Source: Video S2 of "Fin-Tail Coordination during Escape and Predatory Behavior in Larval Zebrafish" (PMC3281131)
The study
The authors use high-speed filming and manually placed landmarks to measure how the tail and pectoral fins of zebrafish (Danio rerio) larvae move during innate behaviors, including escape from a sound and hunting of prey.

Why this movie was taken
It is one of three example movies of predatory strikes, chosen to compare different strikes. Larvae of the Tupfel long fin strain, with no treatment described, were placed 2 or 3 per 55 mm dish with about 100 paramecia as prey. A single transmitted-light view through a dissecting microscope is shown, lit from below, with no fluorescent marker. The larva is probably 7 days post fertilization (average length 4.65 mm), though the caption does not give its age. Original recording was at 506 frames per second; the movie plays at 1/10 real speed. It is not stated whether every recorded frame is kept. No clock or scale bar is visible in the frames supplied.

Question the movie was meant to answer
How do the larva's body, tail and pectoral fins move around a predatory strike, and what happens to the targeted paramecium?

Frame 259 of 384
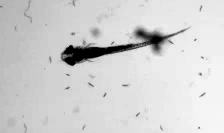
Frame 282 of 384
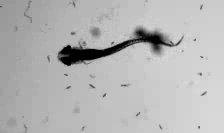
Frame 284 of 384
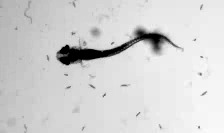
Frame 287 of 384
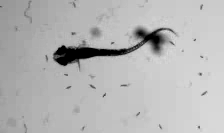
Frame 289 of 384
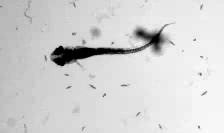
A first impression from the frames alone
Target moves along the larva's heading but across its own long axis, so it is probably pushed by water rather than swimming. From about frame 230 the target shifts ahead of the snout while its rod-shaped body stays nearly broadside to the larva's path. Its shift quickens when the lunge starts: by my contact-sheet estimate it moves at roughly half the snout's speed over frames 282-289. Paramecia normally swim along their long axis, so broadside translation that speeds up with the snout points to a bow wave. The notes left pushing and swimming unresolved, and body orientation offers a way to separate them. If this is right, forward swimming loses part of its closing speed to pushed water, which the gape at frames 289-292 must overcome.

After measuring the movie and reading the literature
A lunging larva seems to push its prey
In one filmed lunge, a paramecium lying broadside to a zebrafish larva's snout was carried sideways ahead of it at about 40% of the larva's speed, far faster than it had been swimming, just before the mouth opened and took it in.

A larva closing on a paramecium displaces water that could carry the prey away. The decisive test, passive particles in front of the head, cannot be made on these films, so water as the agent remains inferred.

The observation holds for the one target in this movie. Flicker repeats every 5.05 frames, or 100 Hz at 506 frames per second, which supports the time base. Over frames 282-289 the target moved 2.95 px forward while the snout moved 7.01 px and the eyes 7.12 px. Of this, 2.79 px was across its own long axis and 1.08 px along it. It reached 8.3 mm/s, against at most 1.3 mm/s along x in the same cell during frames 1-225. Among 17 other moving, elongated objects, 16 moved mainly along their own axis; none exceeded 0.69 mm/s across it, while the target reached 5.4 mm/s.

For the lunge, passive carriage is the best account. The ratio of prey to snout speed is 0.08 at 16-20 px and 0.3-0.5 below 13 px, though not monotonic closer in, where there are few frames. It falls between inviscid and Stokes sphere estimates.

Several results limit the reading. From frame 200 to 276 target and snout speeds correlate at only 0.26, and the target kept moving forward while the snout backed up at 267-276. The slow drift from frame 230 may therefore be largely swimming or lingering flow. In S1 a retreat of 2.9 px left the prey almost in place, although a 2.2 px advance shifted it 0.9 px. In the fast S3 strike the prey moved only a tenth as far as the head, off-axis and over two frame steps. So 3 of 3 strikes show some forward shift, but only 2 of 3 show a ratio near 0.4.

Over frames 282-290 the snout advanced 8.5 px and the prey 3.5 px, a loss of about 40% of closing speed in this strike. The prey was still moving forward at 290, lay at the mouth at 291 and was gone by 292. That gape must overcome the push is plausible but untested.

The paper describes only the final movement toward the mouth; Figs 1, 4, 5 and 6 do not plot prey motion. Bow-wave pushing and compensating suction are known. What is left is the size: a clownfish larva model predicts about 2% extra distance. Important papers were not available, so I rate this as a new case of a known effect.

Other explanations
Active swimming or avoidance: against, mostly across-axis and 8 mm/s; 16 of 17 neighbours move mainly along their axis. For, 1.08 px along-axis motion and persistence during the snout's retreat. About 8% for the lunge, 40-50% as a main contributor before 277.
Tilt or vertical motion seen in projection: apparent length falls from 7.7 to 6.2 px over frames 287-290, so some tilt or edge loss is possible at the very end. About 4%.
Tracking, shadow or compression artefact: noise 0.05 px, gap 4.7 px at 289, shift visible by eye. About 3%.
Pectoral-fin flow rather than the head: untested separately. A neighbour beside the head reversed from 2.1 mm/s forward (266-276) to 3.6 mm/s backward (284-293); this fits return flow round the head or the sweep of the left fin, extended then, so it decides nothing.

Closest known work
Nearest: PMC9626256 (opened by passages), larval clownfish and copepods. Same: states that prey can be pushed by the bow wave and that suction counters it. Differs: species and prey; its inviscid model predicts about 2% extra distance, with jaw extension. Left as new: a measured size of prey carriage in one zebrafish strike, with prey orientation used to separate carriage from swimming.
PMC12517347 (opened by passages), review: bow wave pushes food away, compensatory suction offsets it. General principle.
PMC7240303 (opened by passages): flow reversal in larval mouths; no bow-wave passage returned.
PMC3675323 (opened by passages): zebrafish strikes on paramecia; no bow wave or pushed prey in passages returned.
PMC3650304: no match. PMC12237402: cichlid larvae, no pushing in passages returned.
PMC5413926 not available. Other directly relevant work cited there (Yaniv 2014, Stewart 2014, Holzman and Wainwright) was not read, so prior measurements may exist.

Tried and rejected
Correlation over frames 200-276 only: 0.26, so early drift is not tied to the snout.
Pull-back on retreat: not seen in the main movie (267-276) or S1 (180-200); against simple reversible coupling.
Monotonic rise of ratio with nearness: not met below 11 px.
S3 as a strong-lunge test: ratio 0.10 over two frame steps; an earlier S3 fish segmentation failed and was discarded.
Neighbour reversal as proof of return flow: confounded by the fin.
Correction to my first draft: I had set aside two neighbours with larger across-axis speed as near fins or debris without checking; all 17 moving objects are now counted.

